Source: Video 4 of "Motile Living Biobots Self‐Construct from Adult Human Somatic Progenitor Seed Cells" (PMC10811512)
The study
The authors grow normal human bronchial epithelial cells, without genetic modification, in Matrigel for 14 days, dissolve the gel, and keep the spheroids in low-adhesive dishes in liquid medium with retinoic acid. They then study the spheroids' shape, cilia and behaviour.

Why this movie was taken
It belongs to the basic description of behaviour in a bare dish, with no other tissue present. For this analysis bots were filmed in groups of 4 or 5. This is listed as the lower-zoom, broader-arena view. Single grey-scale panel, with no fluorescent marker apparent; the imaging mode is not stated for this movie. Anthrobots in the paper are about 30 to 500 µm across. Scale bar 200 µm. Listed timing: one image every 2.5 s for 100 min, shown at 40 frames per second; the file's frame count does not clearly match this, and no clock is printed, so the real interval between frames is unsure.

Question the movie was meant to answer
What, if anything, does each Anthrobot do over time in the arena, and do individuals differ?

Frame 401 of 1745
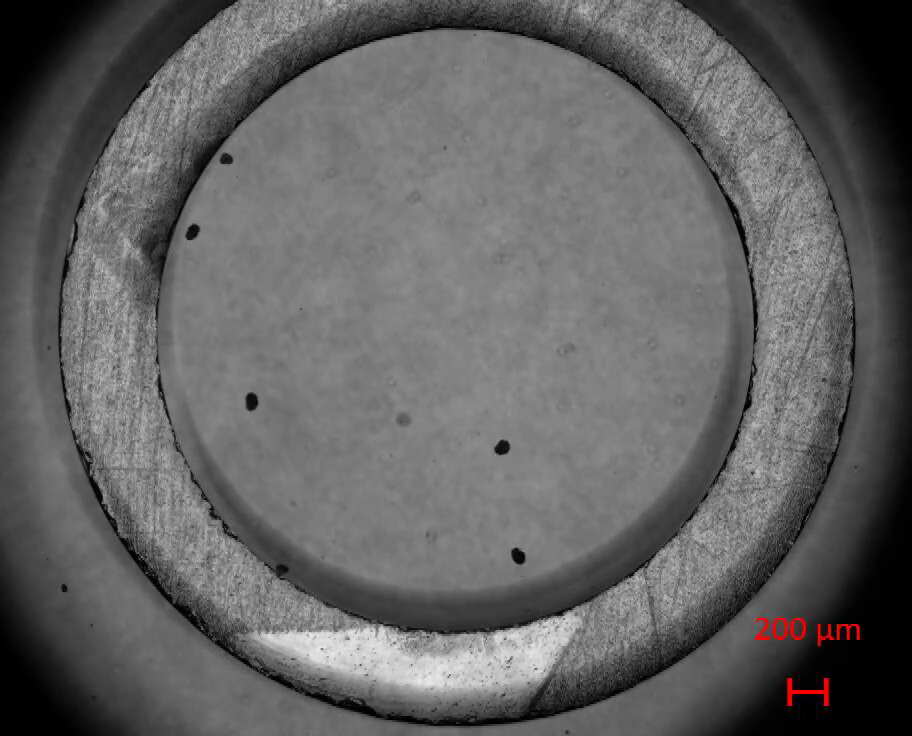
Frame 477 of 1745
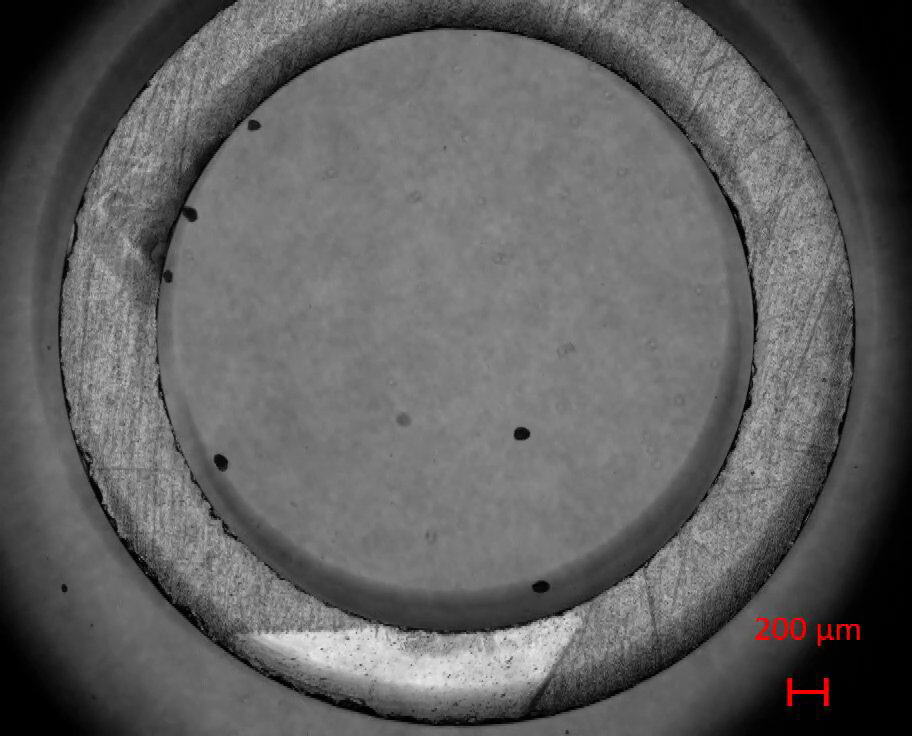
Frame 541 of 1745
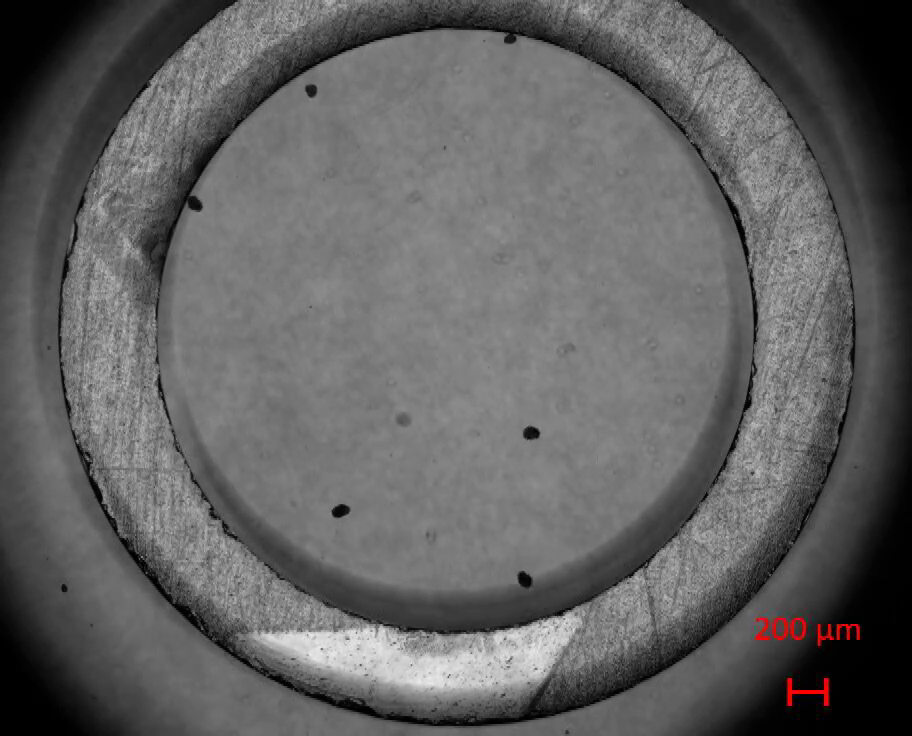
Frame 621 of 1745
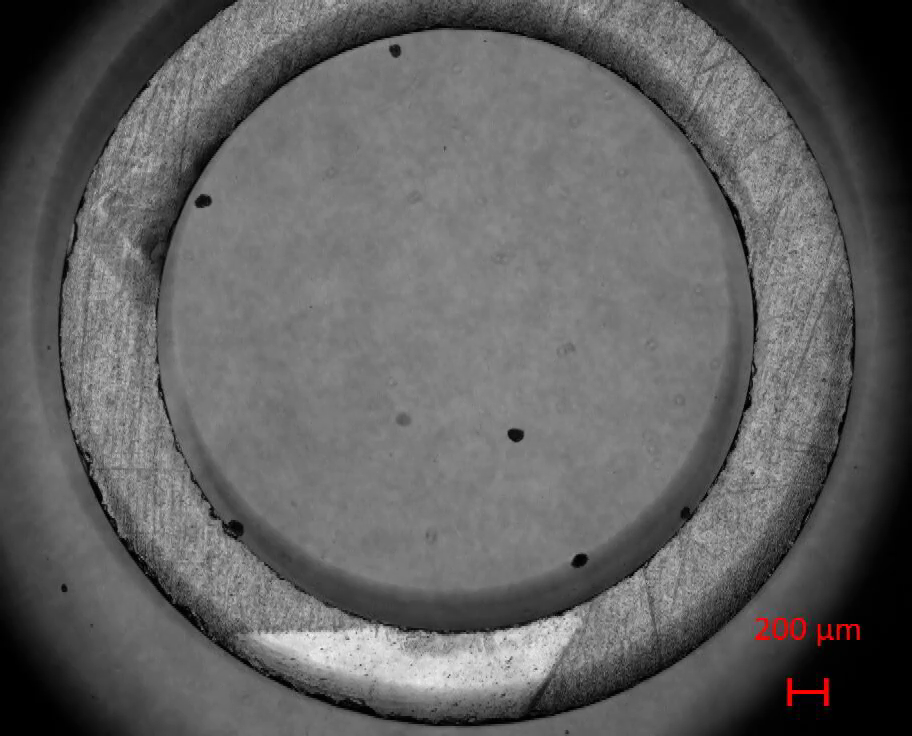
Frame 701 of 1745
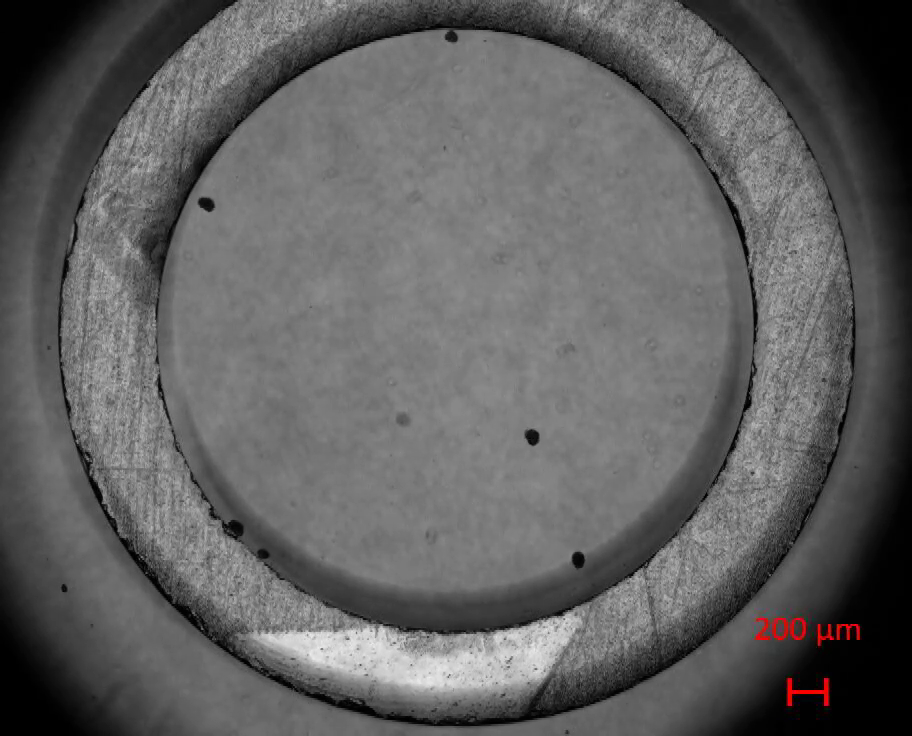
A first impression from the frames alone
A looping Anthrobot widens its turn at constant pace, then turns the opposite way. Seen: it loops clockwise about 330-400 µm wide up to about frame 426. It then opens to a curve about 1.1 mm wide by frame 541 at nearly the same pace (about 17 µm/s if frames are 2.5 s apart). After entrapment, release and collisions it loops counterclockwise (frames 1505-1745), first about 250 µm wide, then looser. Turning and propulsion can therefore change separately. Inference: a body with a fixed cilia layout gives opposite turning seen from above if it rolls over on the dish, and partial roll or tilt would change curvature without changing drive. A change in ciliary beating or in its distribution is the alternative. Either would mean that movement type is a state, not a fixed trait of the body plan.

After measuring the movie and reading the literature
Anthrobot loops one way, later the other
In one dish, two of six swimming balls of human airway cells reversed their circling direction after time at the wall: outlines suggest that one turned over, whereas the other kept the same face up and now swims off in a different direction relative to its own body.

The tests that would settle the cause, seeing the cilia or flipping a bot, cannot be run on this movie. What follows is movement and outline only, from six bots in one dish.

The reader's description holds for the looper. Its size and shape set it apart from both bots it touches, so it was not swapped. Between frames 250 and 541 its clockwise turning fell from 6.8 to 1.2 degrees per second while speed stayed near 16-17 um/s (if frames are 2.5 s apart); a similar fade occurred in frames 10-130. It lay still in a wall notch for about 330 frames, was freed about frame 904 as a small bot arrived, curved faintly counterclockwise (18 of 21 points), and from frame 1500 turned counterclockwise at 53 of 53 points. Pace did not hold across the reversal: speed ended near half.

Aligning each image to the heading adds to this. The long axis lay 39 degrees to the right of travel, then 14 degrees right, then 35 degrees left. During the widening the angle held and aspect changed only 2%, which argues against a large roll as the cause.

Did it roll over to reverse? In both steps single frames fit the same-face outline better than its mirror, 21 of 21 and 53 of 53. That favours thrust re-set relative to the body. But the direct comparison of start with end is no better than comparisons between different bots, and projected area and aspect changed, so tilt is likely and I hold this at even odds. Bot C also shifted its body angle by about 70 degrees without reversing (5 late points), and the sign of the angle does not predict turning sense across bots.

The small bot reversed too, from counterclockwise (59 of 59 points) to clockwise (48 of 49), after a long wall crawl, and slowed fourfold. Its outline afterwards is a mirror image in 49 of 49 frames. So the reader's roll-over idea has support in this bot, and the opposite answer in the looper.

Counts: reversal in 2 of 6 bots; widening at steady speed in 1; a third bot (F) tightened at steady speed. Bot C kept its sense. Supplemental Video 3 gave no clean reversal, with fragmented tracks.

The source paper reports rare changes of movement type, often through collisions, and calls motility a stable fingerprint. Its gyration index, seen in Fig S6, appears blind to left and right. I found no handedness reversal in the passages I read of it or of two related papers. State change through contact is thus known; the reversal and the outline evidence are the new, modest part.

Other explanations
(a) D rolled over onto its other face. For: body angle flips nearly symmetrically, -39 to +35 deg; area and aspect changed; E seems to have done it. Against: 0 of 74 frames in the two steps favour the mirror. About 20%.
(b) Partial tilt with fixed cilia. For: area 210 to 217 to 227 px and aspect 1.46 to 1.39 to 1.36 in steps. Against: does not account easily for the widening at fixed body angle. About 20% as sole cause of D's reversal.
(c) Damage or loss of cilia in jam or collisions. For: D's final speed is half, E's a quarter, of the start. Against: D was fastest (21 um/s) just after release. About 10% alone.
(d) Swap with a partner: excluded by shape for D. E has no equal-sized partner in shape (128-151 px, aspect 1.11-1.14), but F is near in size (110 px, 1.35).
(e) Aliasing: not for D or E, under about 60 deg per step; it does affect B and early A.
(f) Wall guidance: only open-water points were used for turning.

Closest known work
PMC10811512 (source; passages, Figs 2, 4, S6 opened): nearest. Same bots; reports type transitions and blames collisions. It does not report handedness and calls type stable.
PMC12467051 AggreBots (passages opened): translational speed, body-axis rotation and path curvature as per-bot averages; no match for clockwise, handedness or flip.
PMC12376695 Anthrobot life cycle (passages opened): angular speed and gyration over 48 h of eversion; no match for handedness.
PMC4438609 (opening only): E. coli circle sense and curvature depend on surface slip. PMC12053360 (opening only): turning sense of Chlamydomonas uni1 changes with waveform.
Left as new: handedness reversal in individual Anthrobots (2 of 6) with outline evidence on which face is up, and widening at constant speed (1 of 6).

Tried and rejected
First tracker swapped identities; rejected after shape-weighted linking and visual checks. Wrong arena centre in a check, fixed in a check. Sign changes of B (1151-1350, 1451-1550) and early A not counted, as fast spinning is undersampled. E at 1551-1650 has mixed signs while nearly still (under 2 um/s); not counted as a second reversal. Video 3 tracks 5, 12, 21, 23 are merged or broken. Rejected: large roll as cause of widening; body angle as the determinant of turn rate (rate varied fivefold at constant angle) or of turning sense. Not possible here: seeing cilia, a side view, a mechanical flip, the frames left out in decoding.

